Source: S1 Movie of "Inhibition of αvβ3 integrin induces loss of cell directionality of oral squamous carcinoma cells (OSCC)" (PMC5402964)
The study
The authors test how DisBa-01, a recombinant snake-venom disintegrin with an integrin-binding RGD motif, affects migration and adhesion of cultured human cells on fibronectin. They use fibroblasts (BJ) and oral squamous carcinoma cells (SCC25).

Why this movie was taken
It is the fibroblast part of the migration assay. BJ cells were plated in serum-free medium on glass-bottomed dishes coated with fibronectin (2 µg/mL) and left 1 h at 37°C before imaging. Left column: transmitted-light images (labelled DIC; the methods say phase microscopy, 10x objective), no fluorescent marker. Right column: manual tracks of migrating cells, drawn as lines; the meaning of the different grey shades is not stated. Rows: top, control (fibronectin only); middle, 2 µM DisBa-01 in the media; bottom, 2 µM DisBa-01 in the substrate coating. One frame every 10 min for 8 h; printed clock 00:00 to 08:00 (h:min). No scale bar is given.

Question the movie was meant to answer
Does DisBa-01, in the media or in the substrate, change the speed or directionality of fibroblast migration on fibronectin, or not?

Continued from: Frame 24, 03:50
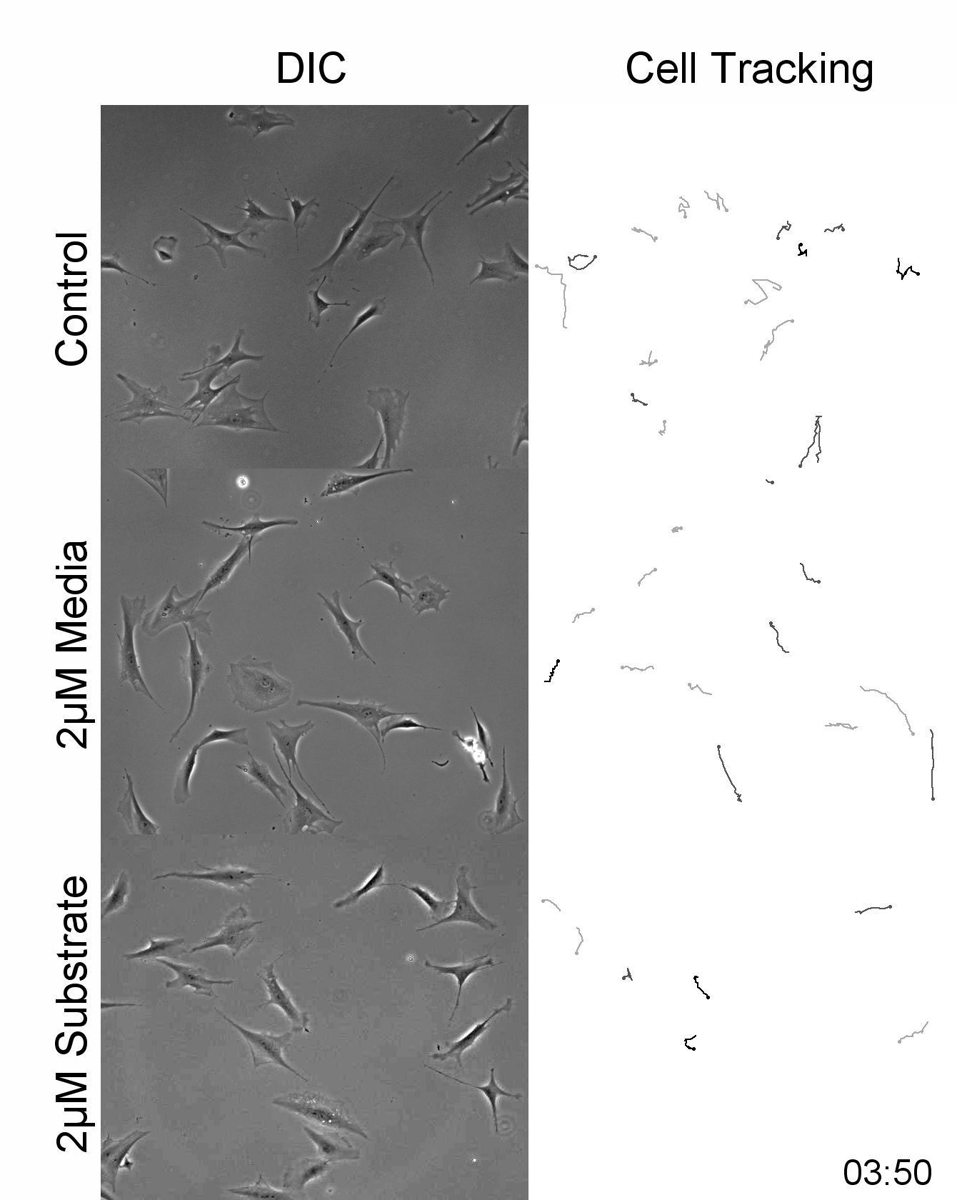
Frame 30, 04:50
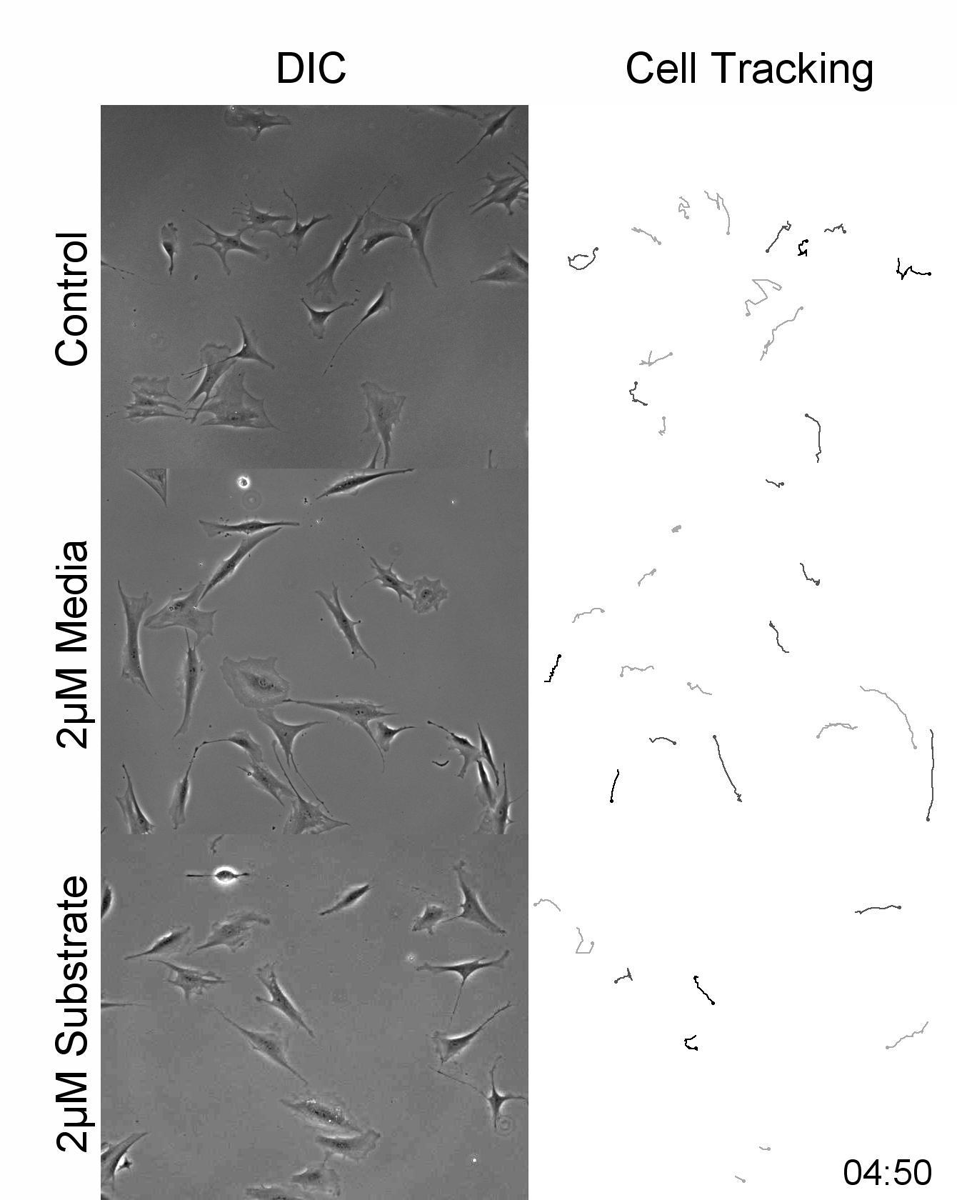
Fibroblasts turn from division back to migration while another enters mitosis. In the DisBa-01 medium, the cell still knobbly at 03:50 has completed cytokinesis. By 04:00–04:10 its daughters flatten, each spreading along the mother's anchored process on its own side, again showing rapid re-adhesion. The older daughters nearby crawl apart at roughly a right angle, one markedly straight, their slender tails still meeting in a thin strand that may be an intercellular bridge. The straight one follows the side where the mother kept her anchored process; its sister, which had no such process in view, turns well away from the division axis. The division axis alone therefore does not set both directions, though an anchored process may help.

On the DisBa-01 coating, an elongated cell contracts by 04:40 into a bright body with thin processes still attached at both ends, probably mitotic rounding that leaves retraction fibres. The daughters born around 03:10–03:20 separate only slowly.

In the control, a long spindle cell commits to one end: its body advances as the opposite end thins into a tail. The fast edge cell leaves the field and its track vanishes, so the visible tracks now under-represent fast control cells.

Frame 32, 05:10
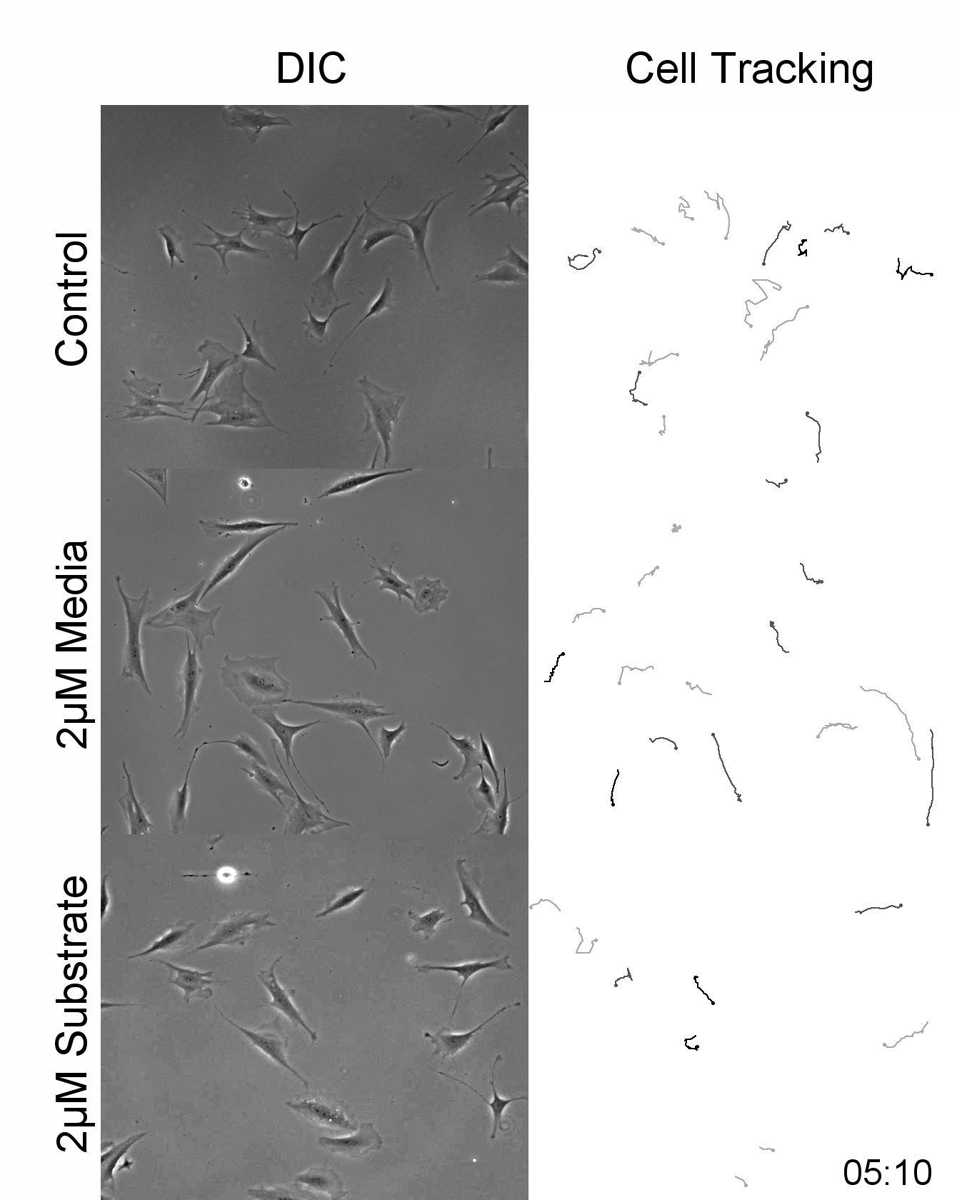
The dividing fibroblast on the DisBa-01 coating completes its rounding: the spindle-shaped body of 04:50 is nearly spherical by 05:10, with no cleavage visible yet. Cortical actomyosin tension and rising pressure probably drive this, while thin processes remain fixed in line on either side. In other adherent cells, such retraction fibres retain integrin attachments that anchor the cell, help orient the spindle and guide daughter re-spreading. Here they show that the cell has given up most of its adhesive area without letting go entirely.

Elsewhere, contraction mostly reshapes cells. In the DisBa-01 medium, a small cell touching an elongated neighbour withdraws a process and becomes a compact, separate wedge. On the coating, a small cell also draws away from its larger neighbour but sprouts several short spikes, so separation has not given it one front.

In the control, the long spindle cell keeps advancing from its committed end, and the looping small cell elongates again. Most tracks in every row gain little, so the comparison of conditions is unchanged.

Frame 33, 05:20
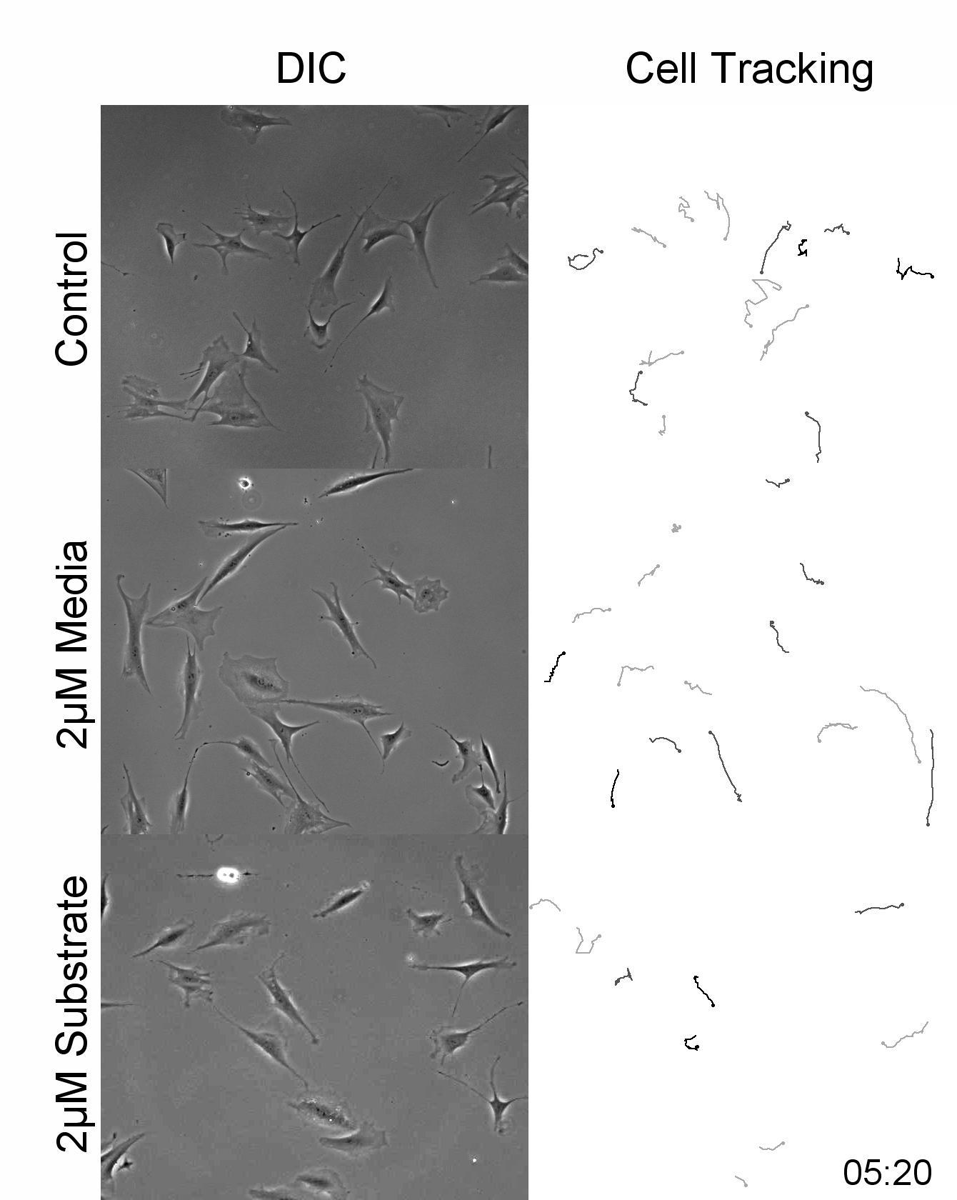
The dividing fibroblast on the DisBa-01 coating is leaving its rounded stage and probably entering anaphase. Its nearly spherical body has become oblong within 10 minutes, and two dark spots, possibly separating chromosome masses, have replaced the single dark centre. Two daughters cannot yet be told apart. The body lengthens along the line of its retraction fibres, which stay attached on both sides. That fits the alignment known from other adherent cells, where pull from these fibres helps orient the spindle. Here the axis also matches the cell's earlier long axis, so cell shape and adhesion cannot be separated as cues.

Elsewhere on this coating, a cell with one long, thin tail replaces a pointed projection at its opposite end with a broader, ruffled edge, while the tail stays anchored. In the control, the long spindle cell's advancing front now meets or overlaps a small crescent-shaped cell; its response is not yet visible. The other cells and tracks barely change, so the comparison still stands where it was.

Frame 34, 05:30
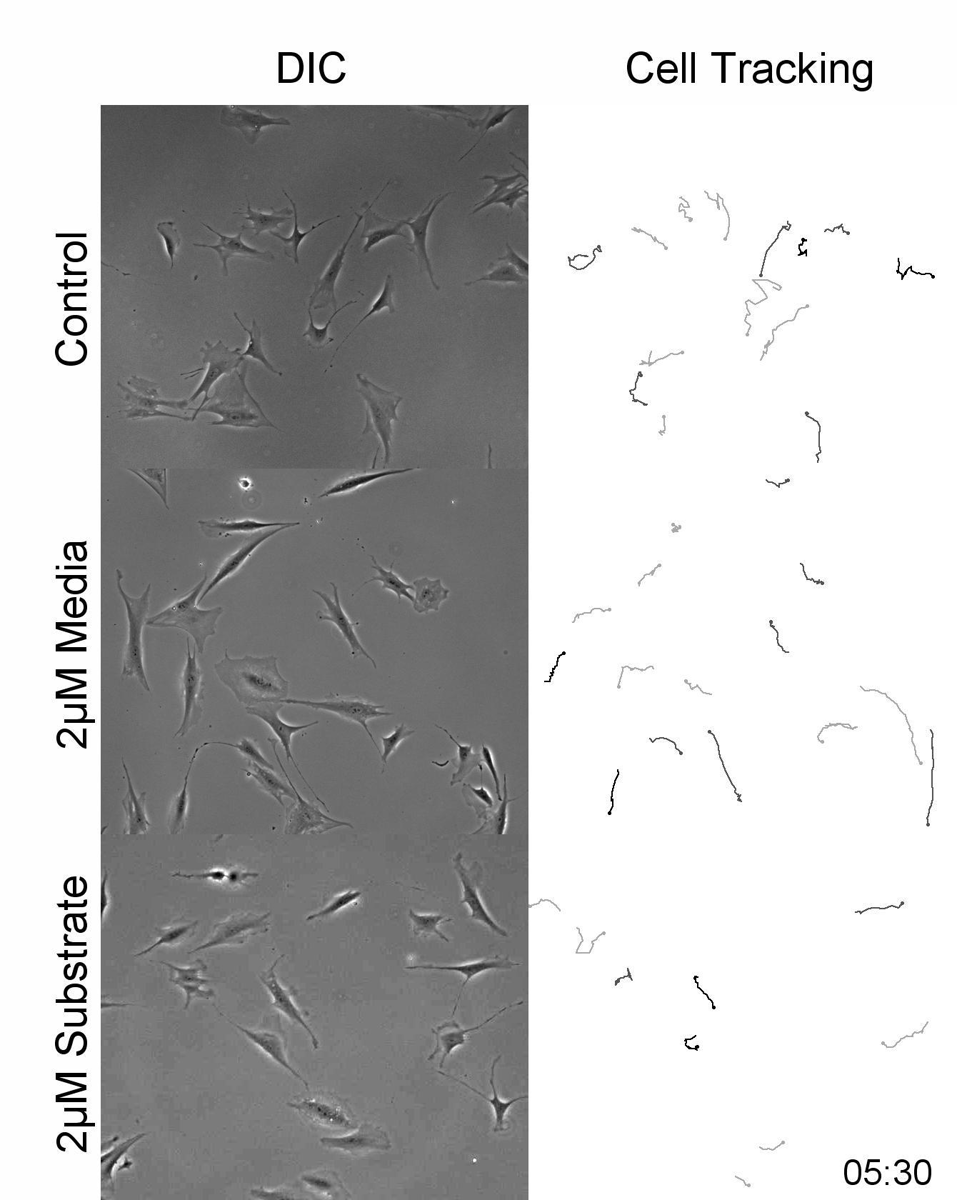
The dividing fibroblast on the DisBa-01 coating has now cleaved, which supports reading the two dark spots at 05:20 as separating chromosome masses. A narrow waist parts two dark, compact daughters, and much of the bright halo of the rounded cell has gone, so they are probably already starting to flatten. An actomyosin ring would have driven this furrow within about 10 minutes, though the daughters may still share a thin bridge. They sit in line with the retraction fibres, one fibre leading outward from each, so each daughter inherits an anchored process pointing away from its sister and probably a ready path for re-spreading.

Elsewhere, protrusions change without much travel. In the DisBa-01 medium, a small cell in the crowded group fans out a thin lamella. The tailed cell on the coating narrows its ruffled edge back toward points, so that front was not stable. The tracks barely lengthen.

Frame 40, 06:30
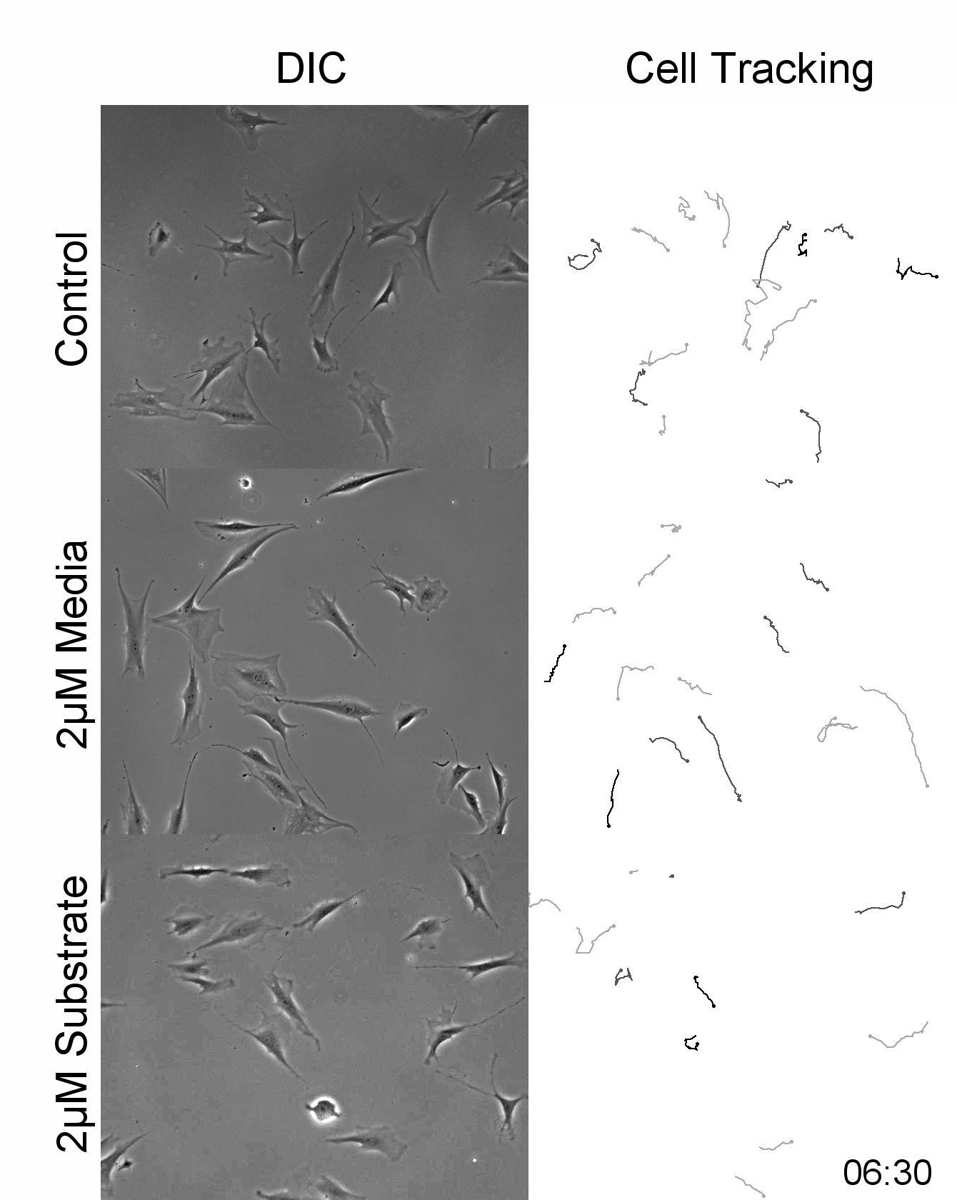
Division on the DisBa-01 coating again gives way to spreading. The sisters cleaved at 05:30 flatten by 05:50, and by 06:30 they lie end to end: one is slender, while the other has fanned out a broader lamella. They spread along the former retraction-fibre line, supporting the idea that the anchored fibres give a ready path, and they have become new track starts. Nearby, a broad cell draws in over about 30 minutes into a bright sphere, probably entering mitosis; cleavage is not yet visible.

Another tracked cell on this coating constricts without rounding into two parallel lobes, separated by a bright gap by 06:10. A nucleus is recognisable in only one lobe, so this is probably one cell pulled apart by rival fronts, not a division.

In the control, the long spindle cell has parted from the outer thread of its tail, which stays on the dish. Its body and shortened tail tip now move forward by similar amounts, so rear release keeps pace with the front. The crescent cell draws further ahead, though one thin process still reaches the spindle's front.

In the DisBa-01 medium, a small spindle advances and shortens as its tail retracts. The straightest track there vanishes after reaching the field's lower edge, so persistent movers are now being lost from this row too.

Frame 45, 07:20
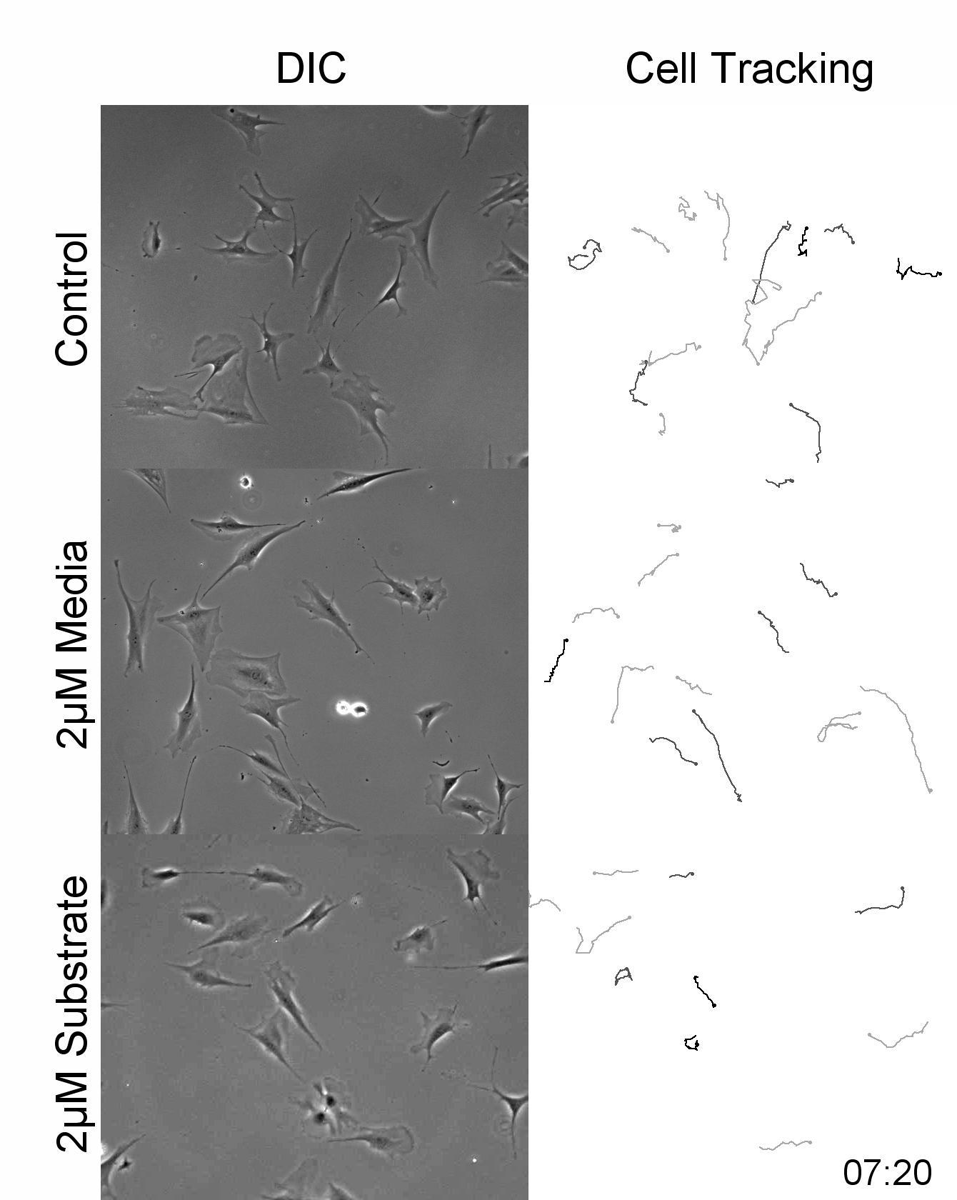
Fibroblasts exposed to either form of DisBa-01 divide again. On the coating, the sphere seen at 06:30 was indeed mitotic: it stays round until 06:50, begins blebbing at 07:00 around two small dark marks that may be separating chromosome masses, blebs vigorously at 07:10, and gives two dark daughters with flattening edges by 07:20. They separate steeply across the line of its anchored stubs and its earlier long axis, so adhesion and shape did not simply dictate this division axis. In the DisBa-01 medium, a long spindle cell thickens at 06:40, and its body rounds within 10 minutes while thin processes stay anchored. These are drawn in by 07:10, when it is oblong along its old long axis; at 07:20 it is two bright lobes, still too rounded to show re-adhesion.

The earlier sisters on the coating crawl apart, one clearly faster, still joined by a thin strand that could be an intercellular bridge or overlapping tails. The two-lobed cell closes its gap and is one body with one visible nucleus by 07:20, so it had not divided. Nearby, a cell recoils its long tail but grows several short spikes and barely travels; rear release alone again fails to set direction.

In the control, a small tailed cell advances into contact with a broad neighbour. More tracks vanish at the lower edges of both DisBa-01 rows, further weakening comparison by eye.

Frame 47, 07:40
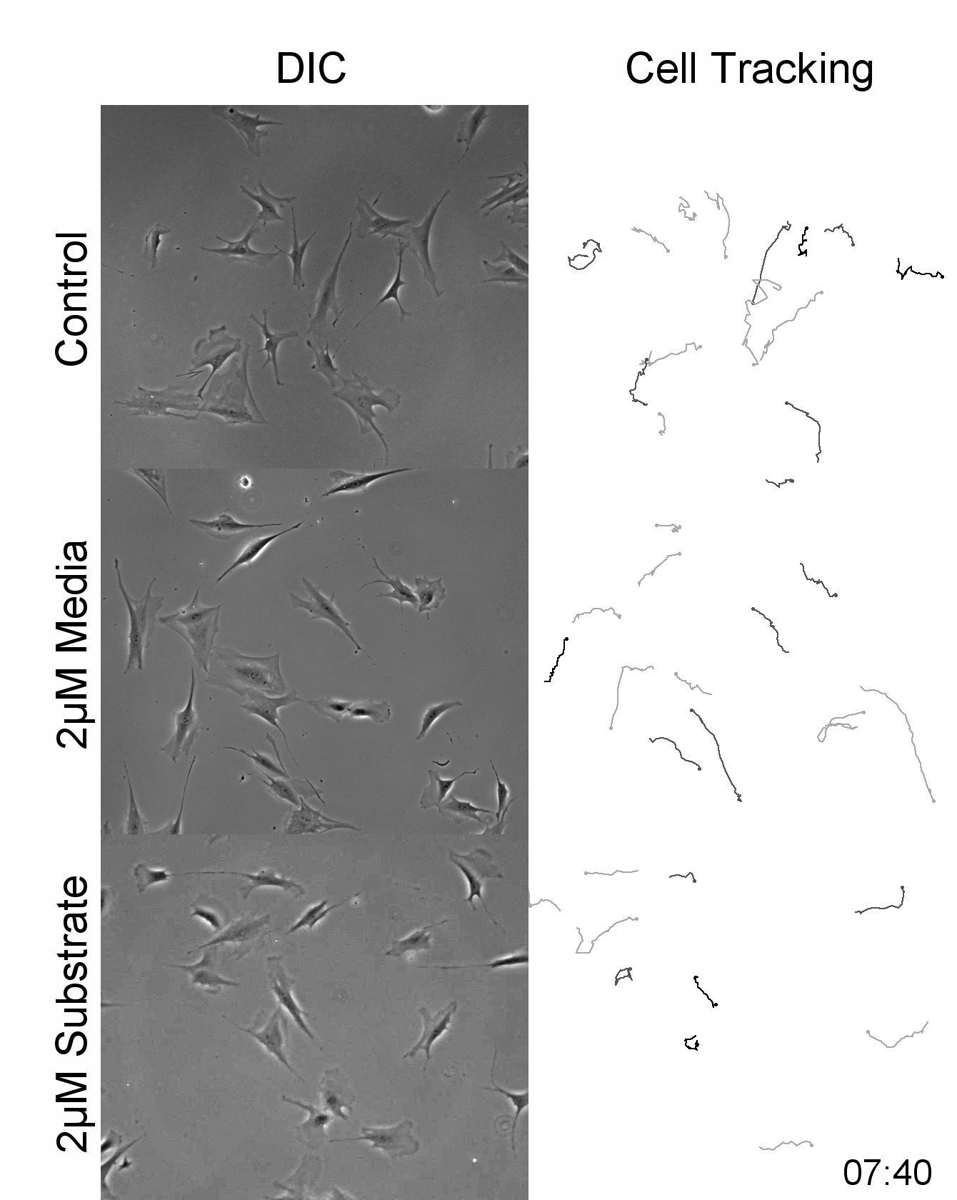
Re-adhesion after division is fast with DisBa-01 in the medium. The two bright lobes of 07:20 lose most of their halo by 07:30 as thin lamellae spread around dark daughter bodies. By 07:40 the sisters are flattened end to end, each extending outward, away from the other. Integrin-based footholds are probably rebuilt within 10–20 minutes, though dissolved disintegrin is present. The sisters born on the coating near 07:20 spread similarly, one broad and the other with several points.

The older sisters on the coating still share their thin strand, but the faster one now fans a broad lamella away from it, consolidating a front opposite that tether. In the media condition, a long spindle draws in its tail while its body edges forward, rear release with only a small gain in track.

In the control, the small cell withdraws its long tail but stays against its broad neighbour, so this contact has not yet produced visible repulsion. Most tracks barely lengthen, leaving the comparison unresolved by eye.

